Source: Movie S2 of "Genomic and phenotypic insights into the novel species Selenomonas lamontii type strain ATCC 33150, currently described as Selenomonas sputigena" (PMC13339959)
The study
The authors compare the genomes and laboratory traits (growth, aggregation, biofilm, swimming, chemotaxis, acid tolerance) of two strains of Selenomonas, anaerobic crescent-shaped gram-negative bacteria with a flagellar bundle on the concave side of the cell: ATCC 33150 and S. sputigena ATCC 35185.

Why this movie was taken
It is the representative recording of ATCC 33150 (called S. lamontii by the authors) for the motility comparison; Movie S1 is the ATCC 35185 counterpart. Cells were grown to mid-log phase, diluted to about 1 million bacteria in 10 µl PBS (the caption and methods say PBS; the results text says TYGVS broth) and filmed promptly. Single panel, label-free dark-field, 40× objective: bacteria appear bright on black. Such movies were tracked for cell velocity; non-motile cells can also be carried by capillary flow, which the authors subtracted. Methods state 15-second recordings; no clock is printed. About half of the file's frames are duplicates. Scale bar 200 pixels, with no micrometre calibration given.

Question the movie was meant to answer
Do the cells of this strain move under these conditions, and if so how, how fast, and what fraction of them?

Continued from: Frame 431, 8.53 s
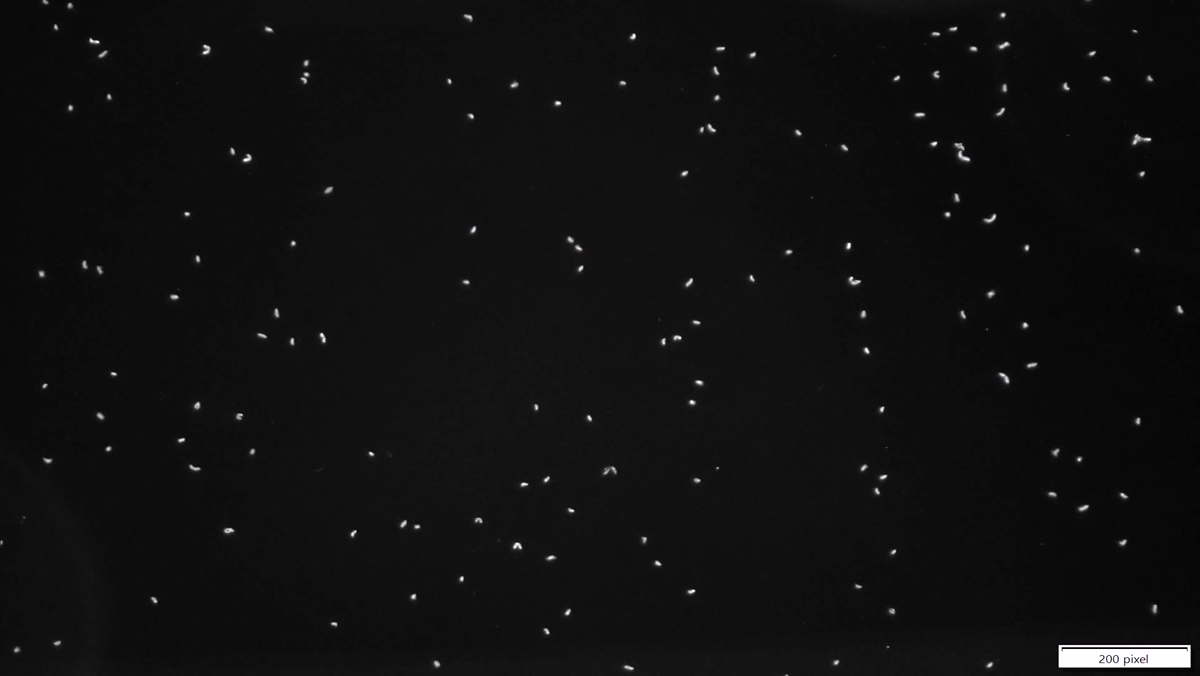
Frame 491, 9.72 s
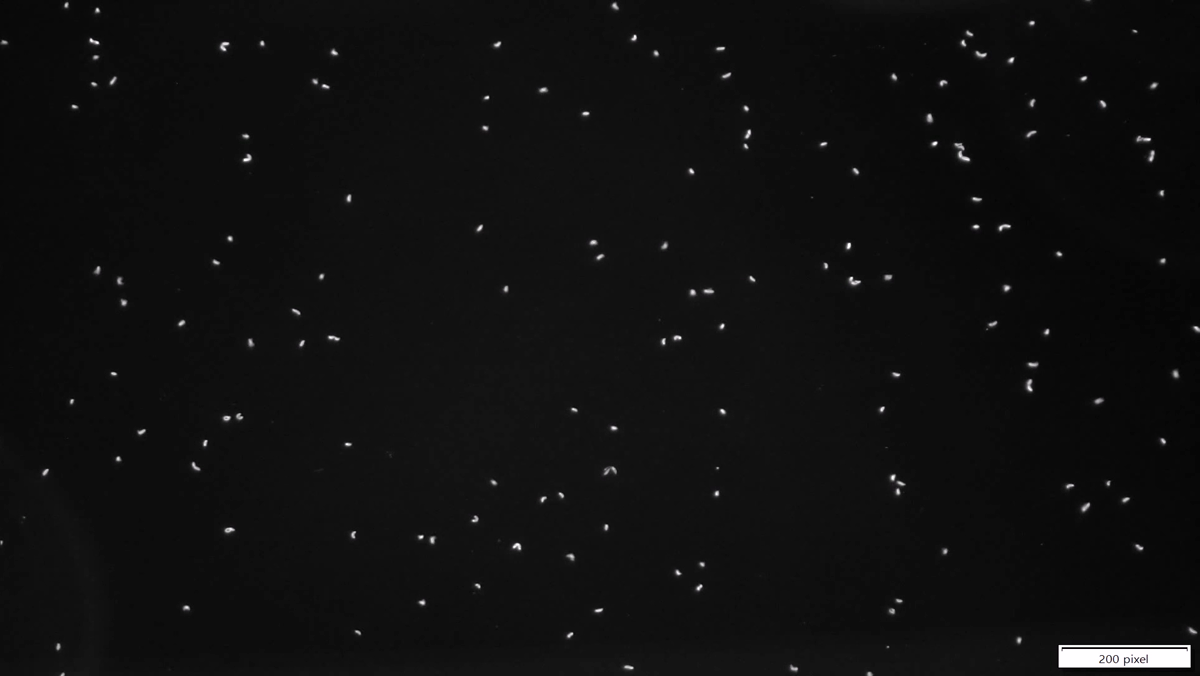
Swimmers now show both straight runs and loops, so curving is not universal. In the centre-right field, one cell barely shifts at first, then climbs almost straight across the stream, covering about 0.6 scale bar in the last second at a fairly even pace. It passes a drifter and ends beside another cell. A steadily turning flagellar bundle could sustain this, perhaps with less wall drag to bend the path.

Just below an attached crescent, a second cell drifts downstream, reverses, brushes up along that crescent and runs off downstream without sticking. Between the two large crescents, one of two neighbours makes a clockwise loop of roughly 0.8 bar, although their close pass leaves identities uncertain. In the left part of the field another swimmer also arcs clockwise.

The upper large crescent turns about 190° clockwise while its position traces a small arc in the same sense, briefly slipping upstream. Linked turning and displacement suggest tight self-propelled circling, so its torque does yield some propulsion. The lower large crescent, the livelier rotor just before, mostly holds its orientation and drifts with the stream, so turning is intermittent in a given cell.

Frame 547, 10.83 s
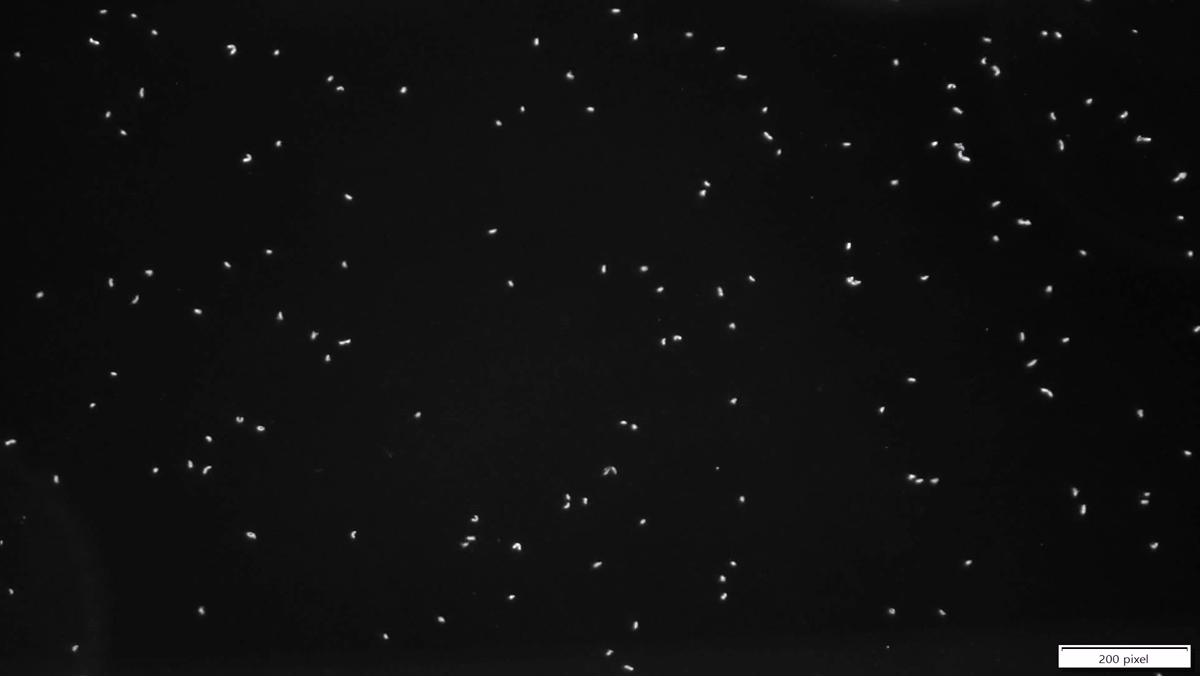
Swimmers alternate bursts, pauses and turns, so motors remain energised about 11 s into the recording. The clearest exception is the straight swimmer in the centre-right field, which keeps climbing across the stream for the whole interval, another 0.8 scale bar, and ends against a drifting cell. Between the two large crescents, one cell barely moves, darts about 0.25 bar downstream and across in 0.2 s, idles about 0.4 s, then climbs. A brief bundle stall or reorganisation would explain this better than steady flow. Near the attached crescent, another cell closes a tight clockwise loop before running downstream. In the lower left, a third weaves about 0.6 bar downstream, bending both ways, so clockwise turning is a bias, not a rule. Passengers travel only about 0.1-0.3 bar.

The upper large crescent turns roughly another 200° clockwise while being carried about as far as a passenger. The lower one's hollow side flips from facing up to facing down within about 0.4 s without a matching in-plane turn, so it probably rolls about its long axis.

One cell drifts onto the attached crescent and is still touching it at the end, whereas a touching trio in the lower right spreads into a line, so contacts remain loose and variable.

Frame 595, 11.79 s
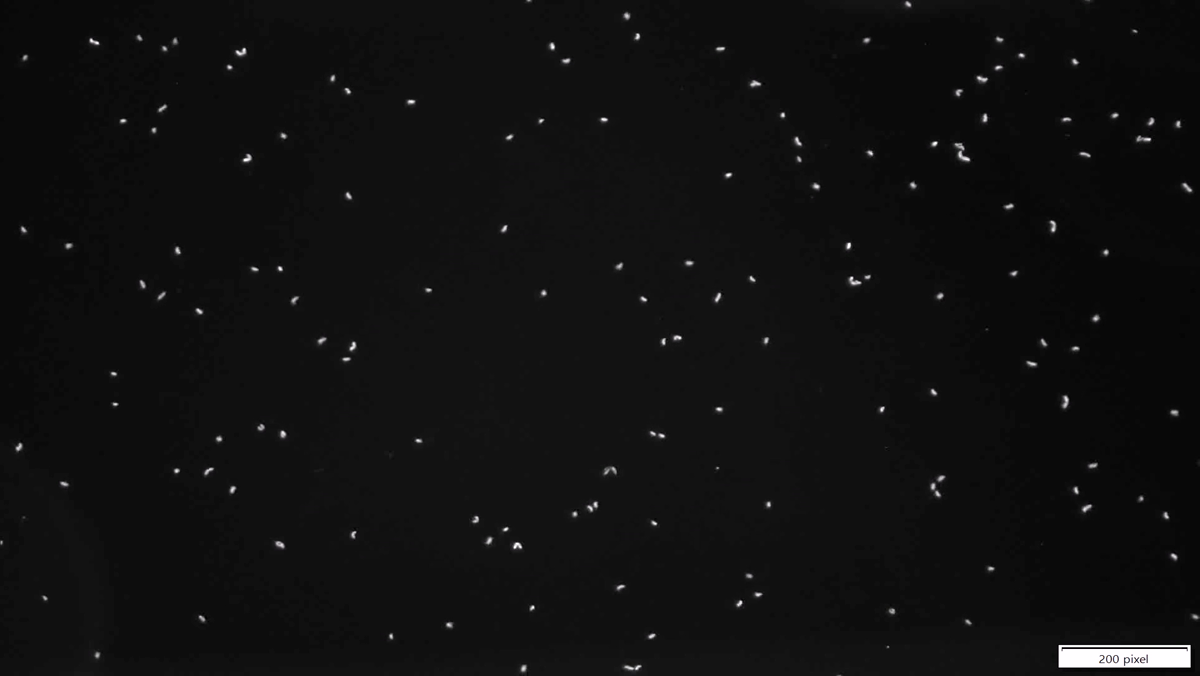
Flagellar motors are still energised nearly 12 s in. The long climbing swimmer meets a drifting cell, their outlines merge briefly, and one cell then runs on steadily downstream along a gentle clockwise arc for more than 0.7 scale bar. It is probably the same swimmer, although the contact leaves identity uncertain. Others make upstream progress: near the downstream edge, one works diagonally against the stream, covering about 0.5 bar, while another enters from that edge heading upstream. A third leaves a bright cell nearby, moves upstream and bends up across the flow. Passengers travel only about 0.1-0.2 bar.

Bursts and pauses also recur: right of centre, one cell darts downstream for 0.3 s, nearly stops, then turns down, again clockwise. Just below the attached crescent, another traces a small clockwise loop.

One bright cell beside the lower large crescent holds its position while changing tilt. It is probably tethered, with flagellar torque still acting, though flow could rock it. The upper large crescent turns about 255° clockwise, briefly slipping upstream, again suggesting circling propulsion; the lower one turns only about 65°.

A small cell at the attached crescent crosses it and separates, so that contact was temporary.

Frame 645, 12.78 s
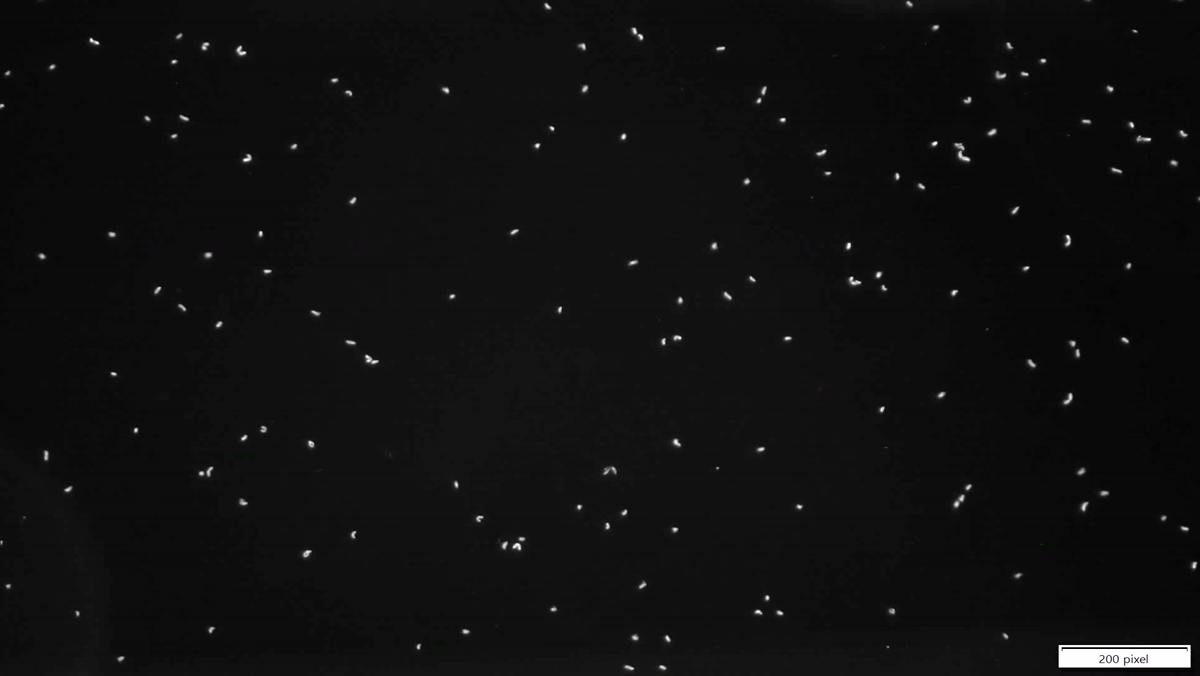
Flagellar propulsion continues nearly 13 s in, and the clearest swimmer shows its direction bending without loss of drive. It runs downstream above the attached crescent, turns steadily clockwise until heading across the flow, then slows beside the small cell just freed from that crescent, covering about one scale bar in 1 s. Passengers drift only about 0.2 bar.

Between the two large crescents, another cell makes a tiny clockwise loop. Nearby, one probably backs upstream, darts downstream for about 0.3 s, then stops, as expected if the bundle reorganises or stalls. In the lower mid-field, a third cuts down and across the stream.

The upper large crescent turns roughly once clockwise while advancing about as far as passengers do. The lower one swings from upright to nearly flat and back within 0.35 s but barely leaves its spot, so transient wall contact with residual flagellar torque now seems likelier than free circling for this cell. The rod beside it still rocks in place, supporting tethering.

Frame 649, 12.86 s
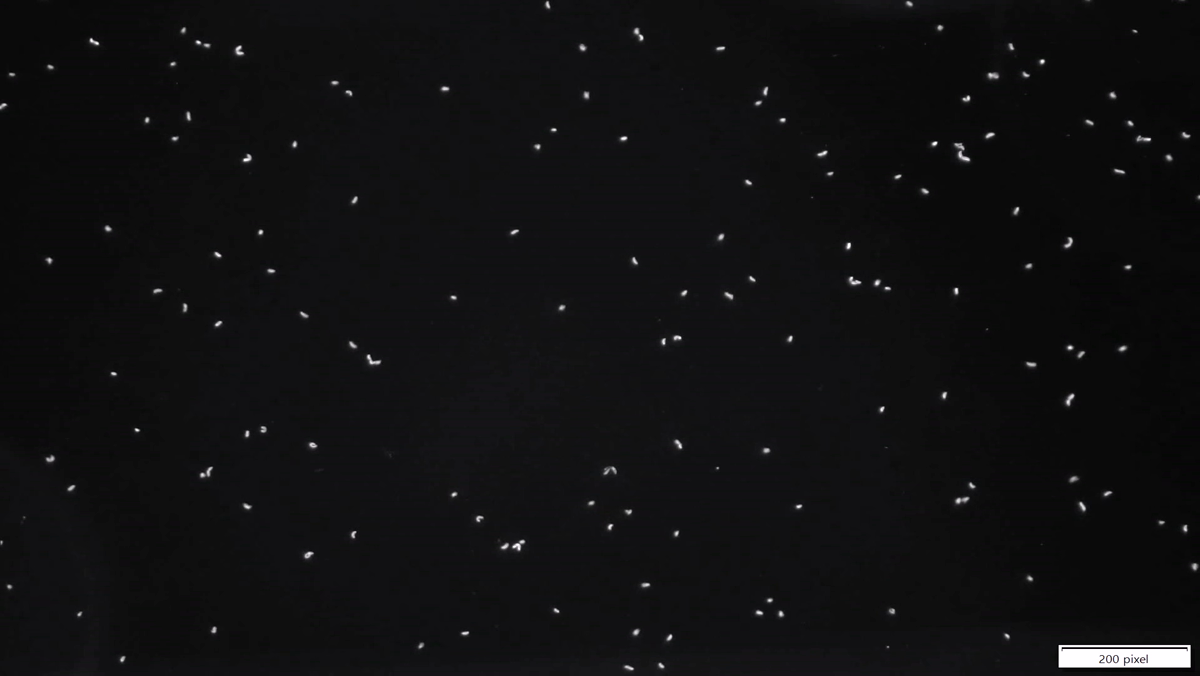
Flagellar propulsion continues in both halves of the field, with neighbouring cells acting independently even over this very short interval. In the left half, one rod backs nearly 0.1 scale bar upstream, and another cell edges upstream and up. Swimmers below mid-field move a similar distance in different directions: one barely shifts, then jumps downstream, while a nearby cell drops across the flow. Near the lower right, one heads upstream and down as another runs downstream. Most passengers advance only 0.01-0.03 bar and attached crescents stay fixed, so neither flow nor field shift explains these opposed steps. Motors are probably the cause, although Brownian motion may contribute to the smallest ones.

The upper large crescent turns about 30° clockwise with little travel, while the lower one barely changes, consistent with wall contact. Beside the attached crescent, a swimmer drops next to the small freed cell, which drifts slightly away. At upper left, a compact outline resolves into two cells, probably a loose contact or overlap ending rather than division.

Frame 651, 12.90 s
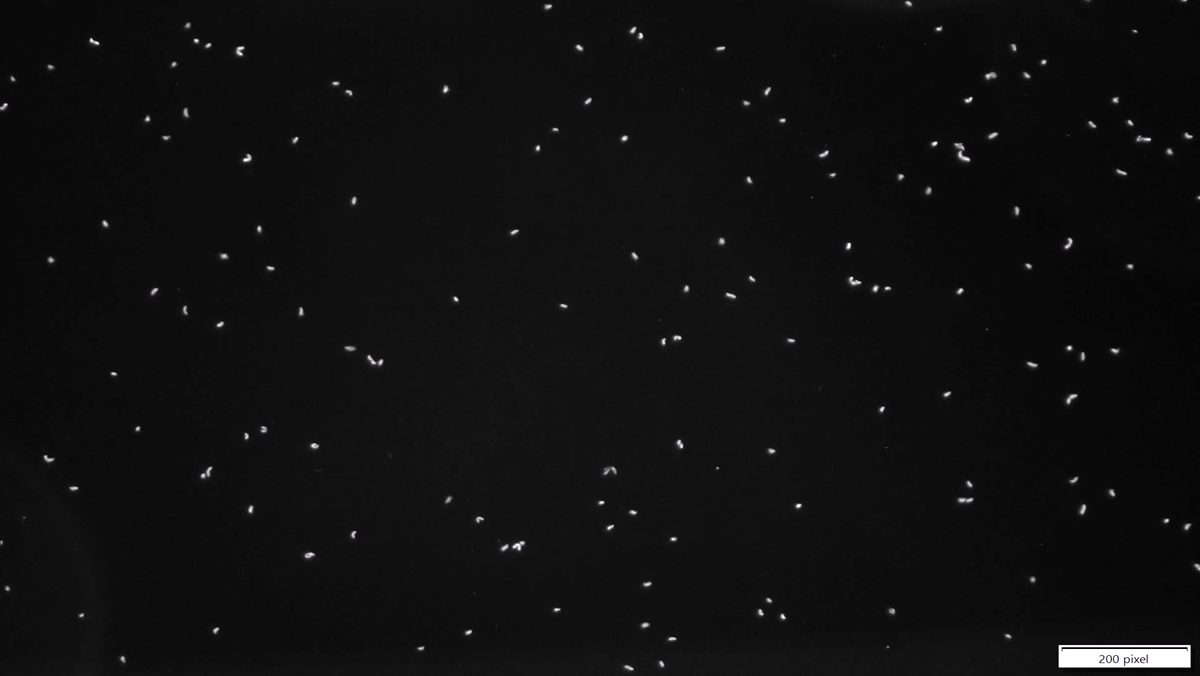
Flagellar motors are probably reorienting cells as much as moving them over this brief interval. In the left half, two rods swing about 50° while shifting only a few pixels, and a third goes from oblique to nearly flat as it slips slightly upstream. Nearby, one cell backs about 0.07 scale bar upstream, another moves upstream and up, and a third advances about 0.05 bar. The hooked cell between them stays put, so uniform drift cannot explain these different motions. Off-centre thrust from a flank bundle could turn a cell faster than it carries it, though Brownian rotation may contribute in such short rods.

In the upper mid-field, two neighbours part as one backs 0.1 bar upstream, so they were probably not firmly joined. Below mid-field, one cell runs downstream while another retreats. The upper large crescent barely changes, so its turning is uneven. A bright rod at lower right reverses its lean almost in place, consistent with loose tethering.

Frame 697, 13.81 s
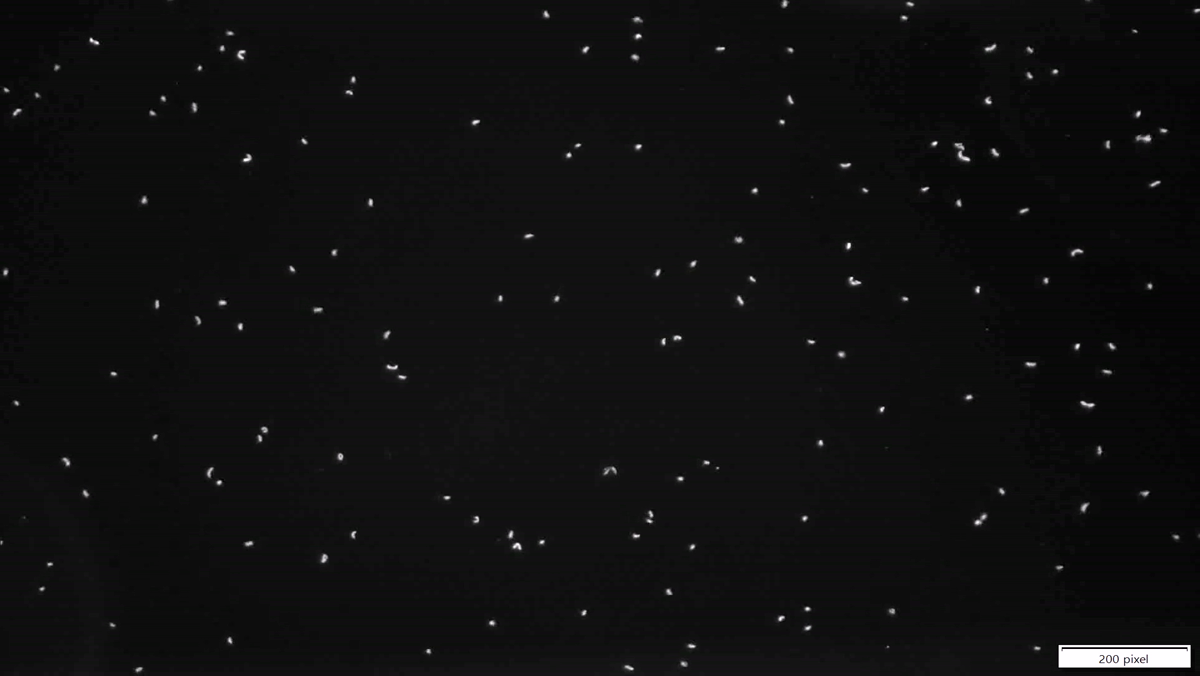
Flagellar propulsion survives pauses. Beside the attached crescent, one of two close neighbours, probably the swimmer that had slowed there, now leaves across and against the stream. It covers about 0.6 scale bar, curving gently clockwise, while its partner drifts only 0.16 bar. In the lower right, another cell darts downstream for 0.3 s, turns back against the flow, then climbs and heads downstream again, a clockwise path of roughly 0.8 bar. Near the lower large crescent, a third loops tightly and ends almost where it began, so net displacement again hides active swimming.

The lower large crescent is carried about 0.13 bar as it tips, so any wall contact has loosened. The upper one advances about 0.1 bar while turning at least half a turn, probably clockwise. A short cell upstream of it repeatedly swings between upright and flat but barely advances. Tethering with residual torque would explain this, though flow could contribute.

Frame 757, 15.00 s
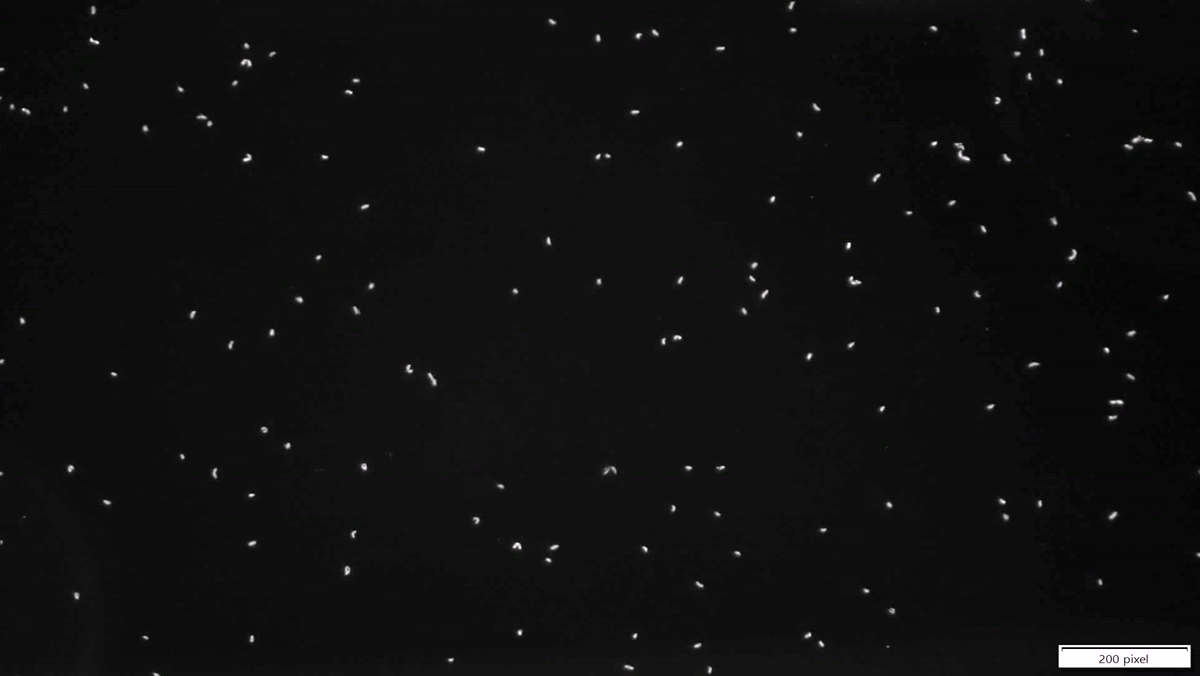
Flagellar motors remain energised at 15 s, near the stated end of the recording. Above the lower right, one cell swims downstream and down across the flow, covering about 0.85 scale bar in 1.2 s, against roughly 0.2 for passengers. Below the attached crescent, another works upstream past a drifter, then swings or reverses downward, so not every turn is clockwise. Near the lower large crescent, a third backs upstream, climbs and bends downstream, a clockwise arc. Near the upper edge, a fast swimmer closes a clockwise loop of about one bar.

The lower large crescent itself makes about one clockwise turn while its position traces a small arc in the same sense. That favours self-propelled circling, so my wall-contact reading at 12.78 s was probably too restrictive. A rod below it climbs about 0.25 bar to its side. The upper crescent slips slightly upstream as it reorients.

Left of centre, one cell apparently descends onto a neighbour, forming an elongated pair by contact rather than growth. About one unattached cell in eight still makes a sustained run in the last 1.5 s, much the same share as at the start, and many of the others still jerk and turn rather than glide.

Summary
Selenomonads swim when ion-driven motors turn the flagellar bundle on the concave flank, so off-centre thrust can roll, turn or propel the crescent. The flagella are not resolved here, so motor action is inferred from cell paths.

A slow stream carries the roughly 120 unattached cells; smooth drifters glide at about 0.2 scale bar per second. About one cell in six is attached; the hooked cell at upper left and the centre-right crescent hold position from 0 to 15 s. From the first second, cells all over the field leave this stream. They loop (before 1.90 s, and at 3.37, 4.56, 6.83, 8.13 s), alternate bursts with pauses (8.49, 10.83 s), run nearly straight (9.72, 10.83 s) and progress upstream (11.79 s), and they still do so at 15.00 s. The share of cells making a run stays at about 10-16% in successive 1.5 s windows, so there is no obvious loss of drive. If the suspension was PBS, carried-over reserves probably powered this.

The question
Yes, ATCC 33150 cells swim under these conditions. Paths that circle, cross or oppose the stream exclude capillary flow alone. Most sustained swimming consists of clockwise arcs and loops, with some straight runs, bursts and pauses.

Relative to the stream, sustained runs typically average 0.65-0.85 bar per second (130-170 pixels on the movie's scale bar), with the fastest near 1.5, against about 0.2 for the stream itself. That is very roughly ten cell lengths per second. Without calibration I cannot give micrometres per second.

The fraction depends on the criterion. Only about one free cell in eight makes a sustained run in any 1.5 s, but about a third of cells followed for 8 s or more do so at least once (27-43%, depending on threshold or drift correction). A further large group jerks far more than the smooth drifters, and the more strongly jerking cells turn mostly clockwise, about 100° per second, whereas smooth drifters show almost no net turning. Counting these, roughly 60% or more of free-cell time shows probable motor activity; smooth, passive gliding accounts for about 10-20%. Differences in size or height could mimic some of the jerkiness, so the higher figure is less secure than the runs. In the companion recording of ATCC 35185, free cells only glide along straight, parallel lines and none of about 220 drifting tracks shows a run or loop, but one movie per strain cannot rule out a difference in handling.

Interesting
1. *Clockwise bias.* Among runs that turn more than 90°, about 90 go clockwise and three anticlockwise (for example at 3.37 s), and changing the assumed stream speed does not alter this. Bundle and body counter-rotating near a wall could cause it; *E. coli* circles clockwise beside a solid surface and anticlockwise beside a liquid-air interface [PMC4438609]. Such uniformity suggests that nearly all the swimmers are near the same surface, or that the cells themselves share a handedness. High confidence in the bias, moderate in the cause. Test: score turns at the lower glass, upper glass and mid-depth; a wall effect should reverse between surfaces and fade in between.

2. *Large crescents that turn more than they travel.* Over 15 s the upper one makes about nine clockwise turns while travelling 1.7 bars, and the lower about six turns over 2.4 bars. Both sometimes trace small clockwise arcs (9.72, 15.00 s), and the lower also rolls (8.53, 10.83 s). A smooth drifter of similar length shows no net turning over 15 s, so flow alone is an unlikely cause. They may be predivisional cells whose bundles compete, or big cells with weak propulsion, which remains a guess. Test: stain flagella and membranes live, and compare with motor-inhibited cells.

3. *Pauses and loose contacts.* Swimmers stop and restart (10.83 s), and several brush or leave attached cells (9.72, 11.79, 13.81 s). One swimmer climbs across the stream for almost 2 s and, probably the same cell after a contact, then arcs down to the attached crescent and leaves it upstream. Motors may stall or reverse, and adhesion may be weak enough to escape. Moderate confidence in the events, low in mechanism. Test: high-speed imaging of labelled bundles, and attachment times with and without motor inhibition.

